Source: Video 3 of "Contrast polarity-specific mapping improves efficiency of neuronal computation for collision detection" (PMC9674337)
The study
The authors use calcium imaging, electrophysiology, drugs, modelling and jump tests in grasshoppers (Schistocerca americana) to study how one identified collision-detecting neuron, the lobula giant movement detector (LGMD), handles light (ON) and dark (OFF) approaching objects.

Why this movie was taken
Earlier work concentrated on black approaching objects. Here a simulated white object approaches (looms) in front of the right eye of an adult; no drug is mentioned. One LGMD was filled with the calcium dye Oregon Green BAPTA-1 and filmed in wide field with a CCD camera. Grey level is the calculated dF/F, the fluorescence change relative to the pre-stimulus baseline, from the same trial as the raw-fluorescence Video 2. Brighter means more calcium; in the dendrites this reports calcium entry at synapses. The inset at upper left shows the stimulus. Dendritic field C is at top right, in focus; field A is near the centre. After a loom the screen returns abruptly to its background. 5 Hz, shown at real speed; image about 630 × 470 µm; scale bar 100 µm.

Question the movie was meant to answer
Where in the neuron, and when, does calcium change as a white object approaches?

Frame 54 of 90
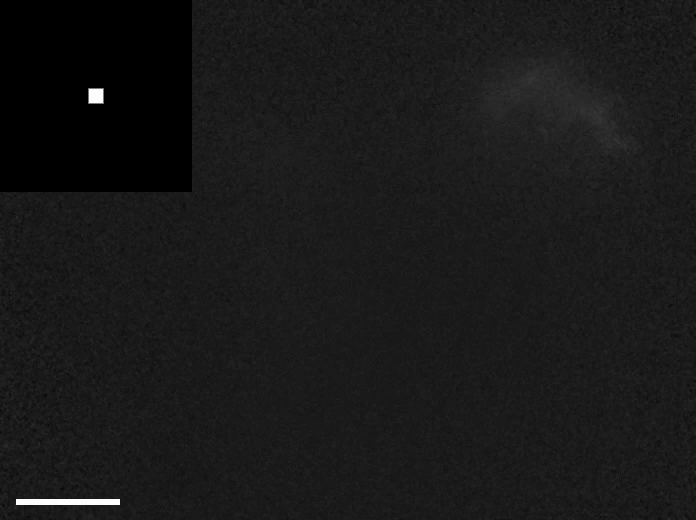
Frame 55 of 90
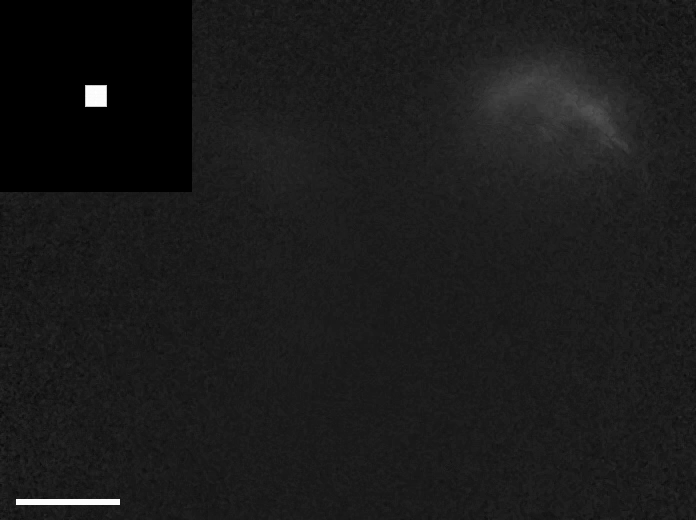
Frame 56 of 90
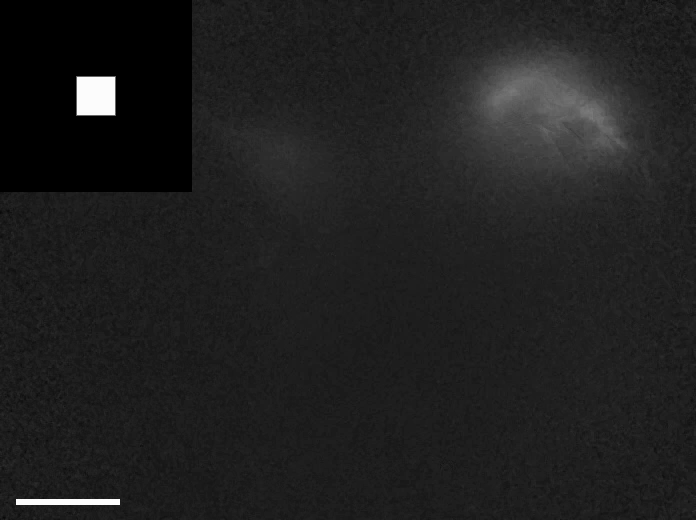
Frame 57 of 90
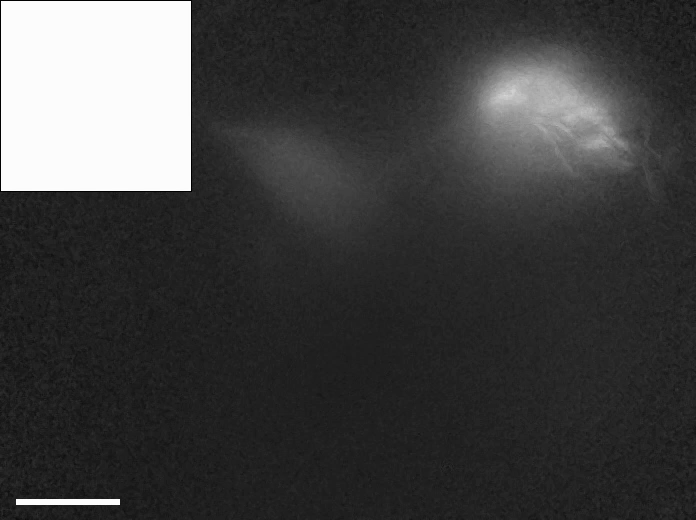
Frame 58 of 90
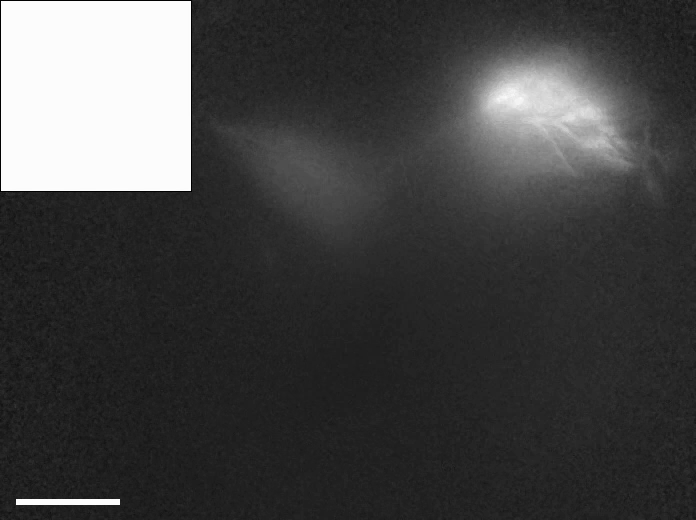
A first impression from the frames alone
Approaching white edges raise calcium mainly in field C, a field known chiefly for inhibition. Seen: field C lightens faintly by frame 51, forms an arc by frame 54, and brightens steeply to a peak at frame 58 as the white object expands. Field A's fan gains only a faint glow in proportion, as scattered light would. Established: fields B and C were known mainly for GABAergic feedforward inhibition, and chloride-conducting GABA receptors admit little calcium. Inference: excitatory, calcium-permeable ON synapses probably end in field C, separate from the OFF map in field A. Local voltage-gated entry is not excluded, and field A is poorly focused.

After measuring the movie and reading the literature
White looms raise calcium in field C
When a white object seems to approach a grasshopper, calcium rises mainly in one small branch region of its collision-detecting neuron, which is the main result the source paper already reports and explains.

The first reader saw that a white approaching square raises calcium mainly in dendritic field C, and inferred excitatory ON synapses there. In this one trial the main sight holds. Field C leaves baseline at frame 51 or 52, forms an arc by 54 and peaks at 58, one frame after the square fills the inset. The raw movie of the same trial agrees, with image shift of 0.4 px or less.

One part is wrong. The faint fan is not field A but the spike initiation zone, as Figure 2 outlines it. Its 25% rise is real. Field A is the blurred area below field C. Its rise during the white loom is small and partly stray light, but when the screen goes dark field A brightens while field C fades, so it also has a signal of its own.

The control movies fit a polarity bias. In the same neuron the black loom drives field A first and field C late, and when the black screen turns white field C steps up much more than field A. In a second neuron, the white dot gives field C about 5.7 times field A, the black dot about equal values. So field C answers black objects too: the fields differ in preference and do not split cleanly. Videos 6 and 7 are one neuron, and Video 2 is the same trial as Video 3, so only one independent neuron supports this in the movies.

What is not tested here is the route of the calcium. I first leaned on field C starting three frames before the spike zone. That lead is mostly a matter of signal size; scaled to peak it is under one frame, so I drop it. The better evidence is the paper's: acetylcholine on field C acts only where applied (3 animals), and a nicotinic blocker there cuts the white-loom signal by 80% (7 animals). The blocker also reached dorsal field A, and voltage was not held, so voltage-gated boosting remains possible. Work cited there finds no voltage-gated calcium channels in the dendrites. I put calcium-permeable ON synapses as the main source at about 90%.

None of this is new beyond the source. It is the headline result, plotted for this neuron in Figure 2, seen in 17 of 17 animals, found again in 7 of 7 in Figure 6 and stated to be the first report of ON excitation to field C. The main part of the proposed test is Figure 3. Which neurons bring the ON signal stays open; this movie cannot add to that.

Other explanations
1. Voltage-gated calcium entry from depolarization or back-propagating spikes as the main source. Against: dendrites lack such channels per work cited by the paper; in the black loom at frame 56 the SIZ has reached 34-41% of its peak but field C only 2-10%; C/A and C/SIZ ratios change with polarity. For: no voltage clamp; the white-loom field C to SIZ lead is under one frame when scaled, and the Video 4 SIZ onset (52) moves to 56 after background subtraction, so onset order is not evidence here. About 0.08; boosting not excluded.
2. Calcium through inhibitory GABA synapses. Against: the known field C inhibition is OFF, the wrong polarity; nicotinic block removes most of the signal. About 0.01.
3. Focus bias. Against: same neuron, and field A is strong in the black loom. It may affect absolute sizes. About 0.01 for the polarity reversal.
4. Scatter as the whole field A signal. Partly true during the white loom (14.2 falls to 7.5 with background subtraction), rejected in full by the dark step.
5. Motion or display artefact. Rejected: shift 0.4 px or less, raw and dF/F field C traces correlate at 0.998.

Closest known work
PMC9674337 (source, opened): nearest and identical; same trial, plus population statistics and the drug test. Nothing is left as new. PMC11592146 (opened by passages): later model that restates OFF inhibition plus ON excitation in field C; no recording. PMC5947989 (opened by passages): HCN sag current is larger in field A than C; not ON input. PMC5075876 (opened, word search gave no match for field C): EM of transmedullary afferents to the LGMDs; no field C match. PMC13267243 appeared in search, not opened.

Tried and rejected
Saturation, drift and display scaling as causes. Scatter as the whole field A signal; the equal-distance sampling in a check was only weak evidence. A wave across field C: none at 5 Hz in this trial. Onset order of field C before the SIZ as evidence for synaptic entry: I used it in a first draft, and it failed when traces were scaled and background-subtracted. My first field A box sat on the SIZ and was replaced after Fig. 2. Background in the Video 4 corner ROI drifts late by up to about 26 grey levels, so only the quick flash step is used, with subtraction.

